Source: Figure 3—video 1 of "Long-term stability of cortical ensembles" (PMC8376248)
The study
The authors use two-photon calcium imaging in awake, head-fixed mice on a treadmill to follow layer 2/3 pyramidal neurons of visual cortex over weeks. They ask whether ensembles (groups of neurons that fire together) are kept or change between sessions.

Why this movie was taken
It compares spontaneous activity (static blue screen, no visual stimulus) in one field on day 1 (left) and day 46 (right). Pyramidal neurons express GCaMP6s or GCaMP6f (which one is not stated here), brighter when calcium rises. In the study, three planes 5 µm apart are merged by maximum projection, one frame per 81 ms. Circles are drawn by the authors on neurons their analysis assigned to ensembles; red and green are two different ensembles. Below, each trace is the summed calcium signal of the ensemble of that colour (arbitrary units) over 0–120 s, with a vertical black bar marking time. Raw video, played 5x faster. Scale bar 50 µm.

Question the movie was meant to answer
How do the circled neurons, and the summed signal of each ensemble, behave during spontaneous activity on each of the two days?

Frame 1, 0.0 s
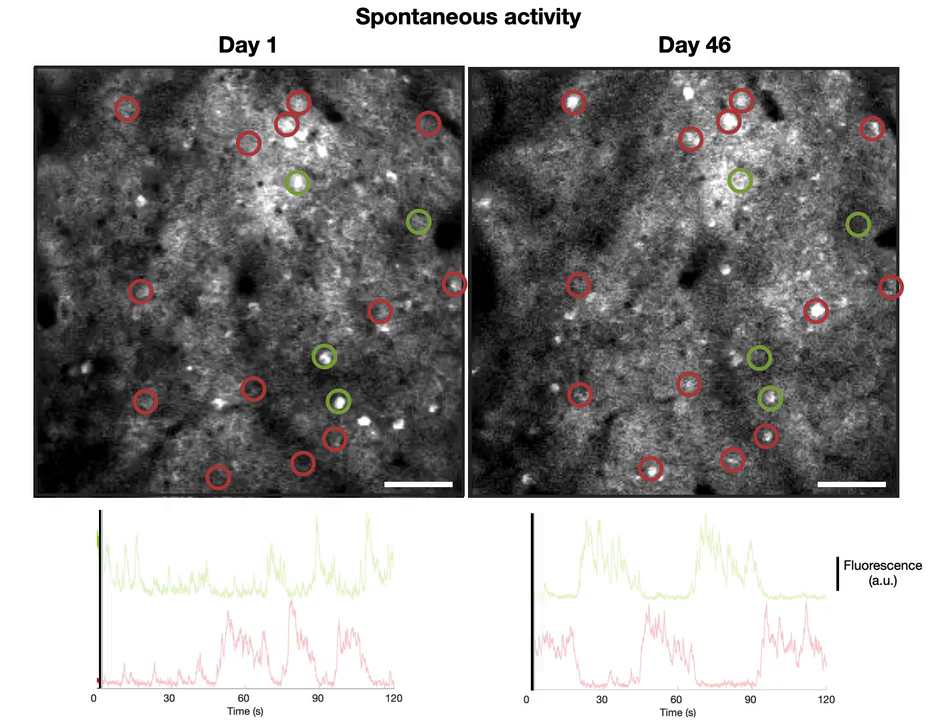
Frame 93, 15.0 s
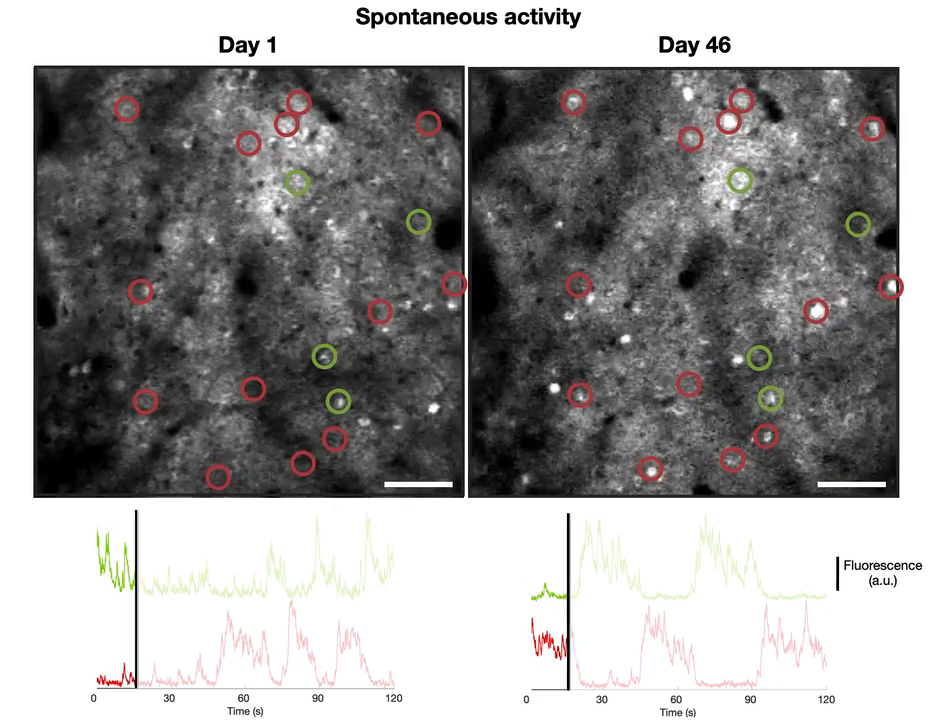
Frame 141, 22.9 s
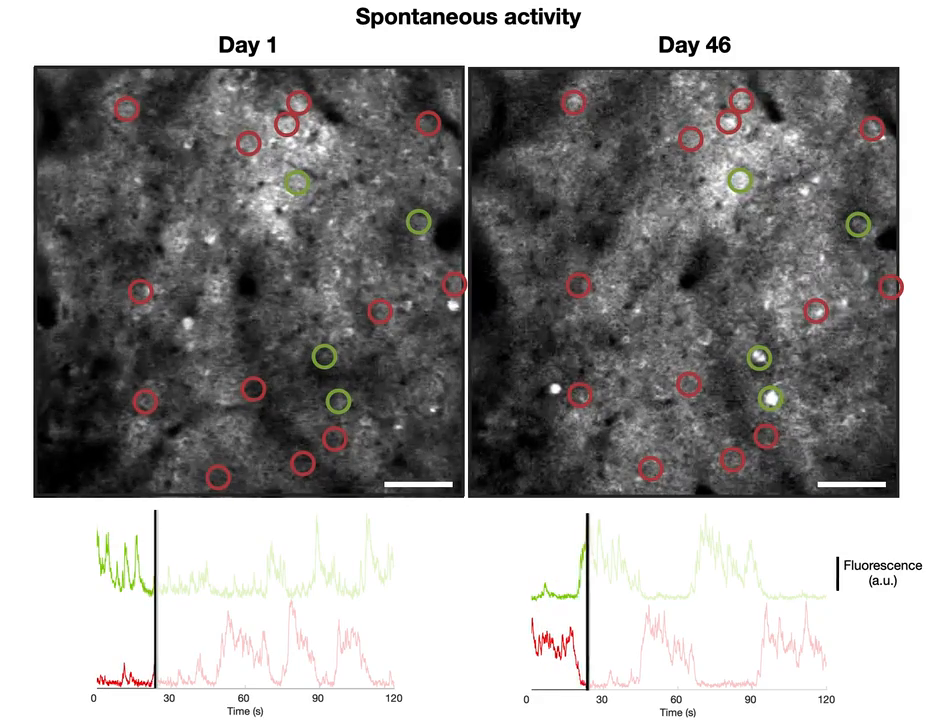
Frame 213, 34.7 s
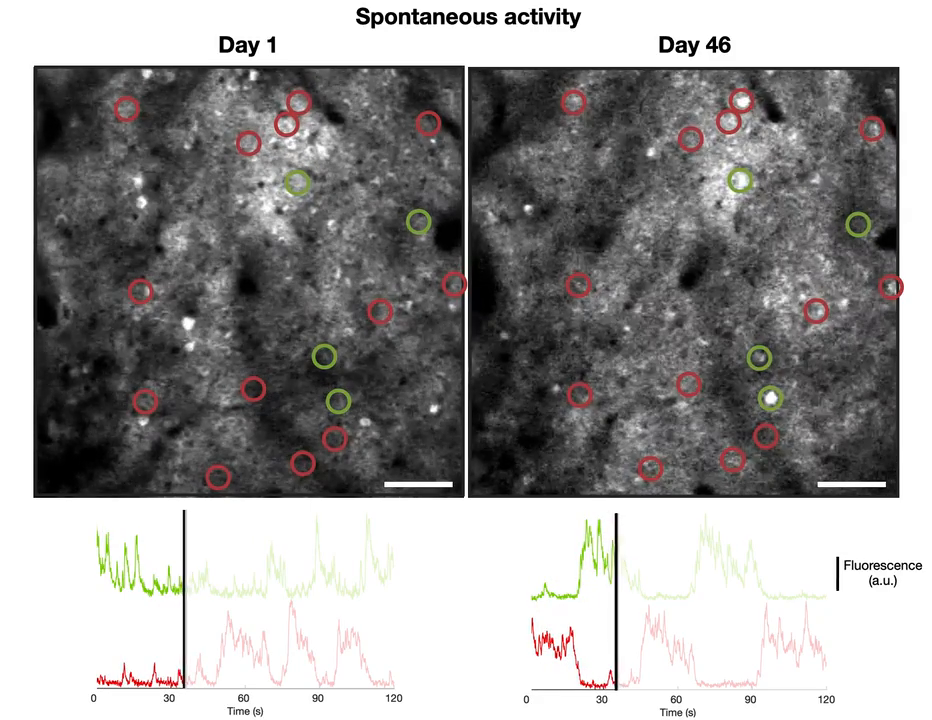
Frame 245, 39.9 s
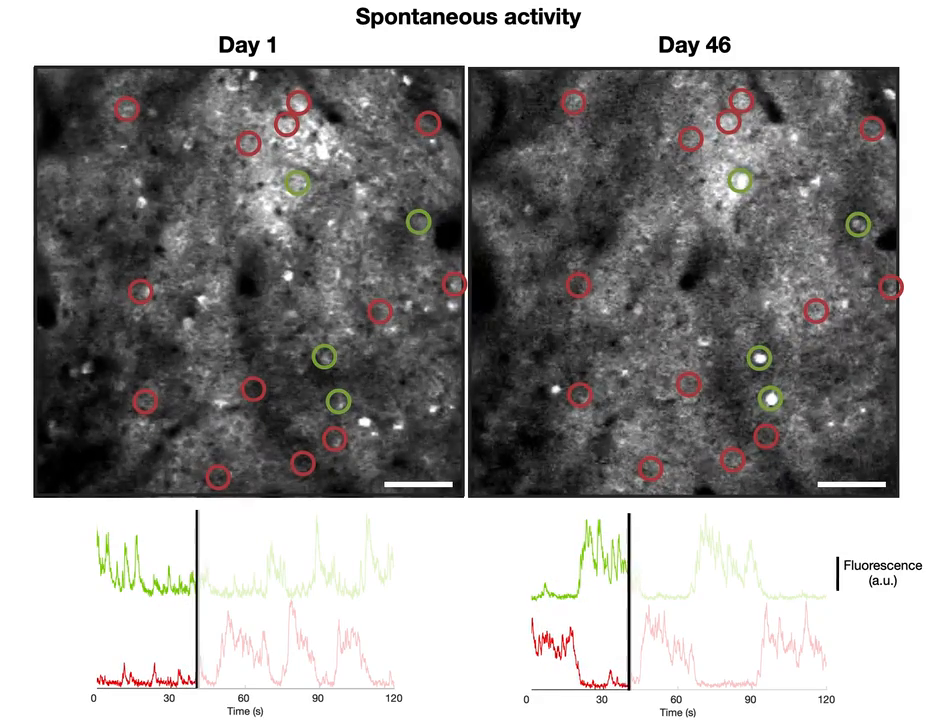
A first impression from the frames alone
Unmarked neurons also sort into two opposing blocs, so the alternation looks field-wide. Seen: three uncircled cells in the first locations brighten during thirteen-cell epochs (about 0-15, 48-63 and 96-117 s, not all in every frame). They are dim or absent in most sampled frames of the four-cell epochs. At least two cells toward the lower right brighten mainly in four-cell epochs (about 31 s, 41-45 s and 70-86 s). Inference: the circled groups may be samples of two larger population states that switch together, rather than two small competing assemblies. The notes report single unmarked flashes but not this two-way partition. Shared behavioural input is as plausible as recurrent wiring.

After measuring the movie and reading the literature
Most unmarked neurons join the two opposing states
On day 46, 49 of 68 bright unmarked neurons in this field switched with one of the two opposing circled groups, most likely tracking running and rest, a split the paper already plots for its tracked neurons.

What cannot be tested comes first: no treadmill, pupil, face or z-stack data accompany the movies, so running as the driver is an inference and axial motion cannot be fully excluded.

The first reader's observation holds. On day 46, 49 of 68 strong uncircled neurons follow one of the two states, 32 with the thirteen-cell group and 17 with the four-cell group, after requiring both a circular-shift test and a response above the 99th percentile of background. The second requirement matters: 39% of background points pass the shift test alone, at about one grey level. Correlations form two clusters (means +0.47 and -0.58), and the first principal component of uncircled cells alone recovers the state (r=0.94). The named cells behave as described, though the brightest soma beside the lower-left circle does not, and the intended one is probably its neighbour. Only two four-cell epochs exist, so single-movie statistics are coarse.

It repeats on day 1 (68 of 107 cells) and on day 46 during stimulation (57 of 92), but less in the day 1 evoked panel (34 of 80, no evidence for two clusters). Clearly modulated cells that could be matched kept their sign: 28/28 and 33/33 between spontaneous and evoked, 21/21 over 45 days. All come from one mouse.

The tissue jitters more in red-like epochs in all four panels, and image motion alone sorts the cells almost identically (r=0.86 to 0.98). That fits running versus rest. It also feeds the main rival, a focus change: background structure differs slightly between states, and only 7 of 24 day 46 run cells show large transients in their off state. Against it are the merged planes, close opposite neighbours, day 1 cells that fire in the off state (23 of 47), and sign retention after refocusing.

The source already plots the essential result: about 54 tracked neurons in a GCaMP6f mouse, two blocs alternating with running bouts, days 2 and 46, and ensembles of both signs. PMC5030095 reports running-enhanced and running-suppressed V1 excitatory cells. What remains is narrow: in this field the circled ensembles look like tracked samples of larger run-on and rest-on populations. The paper's shuffle control does not remove locomotion, while its text argues ensembles are not an epiphenomenon of population activity. Whether regressing out running would weaken these two ensembles is untested, and many other ensembles show little running correlation.

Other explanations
1. State-locked axial displacement changes which cells are in focus (about 12% as main cause; a minor contribution is likely). For: motion and state are tightly coupled, so the motion-only result above serves this rival equally well; background fine structure stays more alike within a state (0.96-0.97) than between (0.94) after lateral registration, a drop as large as that between the spontaneous and evoked sessions (0.94). Against: three planes 5 µm apart are merged; opposite cells come as close as 12 px, about 9 µm; on day 46 7 of 24 run cells and 2 of 14 rest cells, and on day 1 23 of 47 and 8 of 16, still reach over half their on-state size in the off state, which means that for most day 46 cells this test does not help; signs survive refocusing 45 days later, 21/21. The decisive test (z-stack or a calcium-independent label) cannot be run.
2. Lateral motion or neuropil subtraction creates the sorting (4%). It does sort weak ROIs and background, but at 1-3 grey levels, against tens in the named cells.
3. Chance alignment of slow signals (2%). Few epochs, but signs recur across recordings.
4. Two competing recurrently wired assemblies without a shared behavioural input (2%). Not testable here.

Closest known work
PMC8376248 (source, opened): nearest. Same two locomotion blocs in tracked neurons; leaves out untracked cells and does not link the blocs to the circled ensembles in the videos.
PMC5030095 (opened): nearest independent paper. Mouse V1 layer 2/3 two-photon; 47% of excitatory neurons locomotion-responsive during visual stimulation, 28% in darkness, 10% suppressed by running in darkness; grey screen also shows increased activity with running. Differs: no ensembles, no weeks-long tracking.
PMC11575896 (opened): shared gain across mouse V1 rising with running; one positive gain, not two blocs.
PMC8967903 (listing only, not opened): sign of running correlation varies across visual areas.
PMC6525101 (tried, not in the open collection).
Left as new: only the count for untracked cells in this one field, and the link to the example ensembles.

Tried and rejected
Unregistered pass: almost perfect sorting even of weak ROIs; partly motion-driven, redone. Shift band alone: rejected as insufficient because 39% of day 46 background points pass it; background amplitude threshold added. First day 1-day 46 mapping failed (residual 31 px, two circles in swapped order), redone (0.95 px). Dark-spot focus test confounded by lateral shift. Spatial segregation: weak sideways bias (p=0.10, 0.035, 0.05), not claimed. Transition staggering limited by smoothing and noise, not used. Matching to the treadmill trace of Figure 1—figure supplement 4 failed by eye.

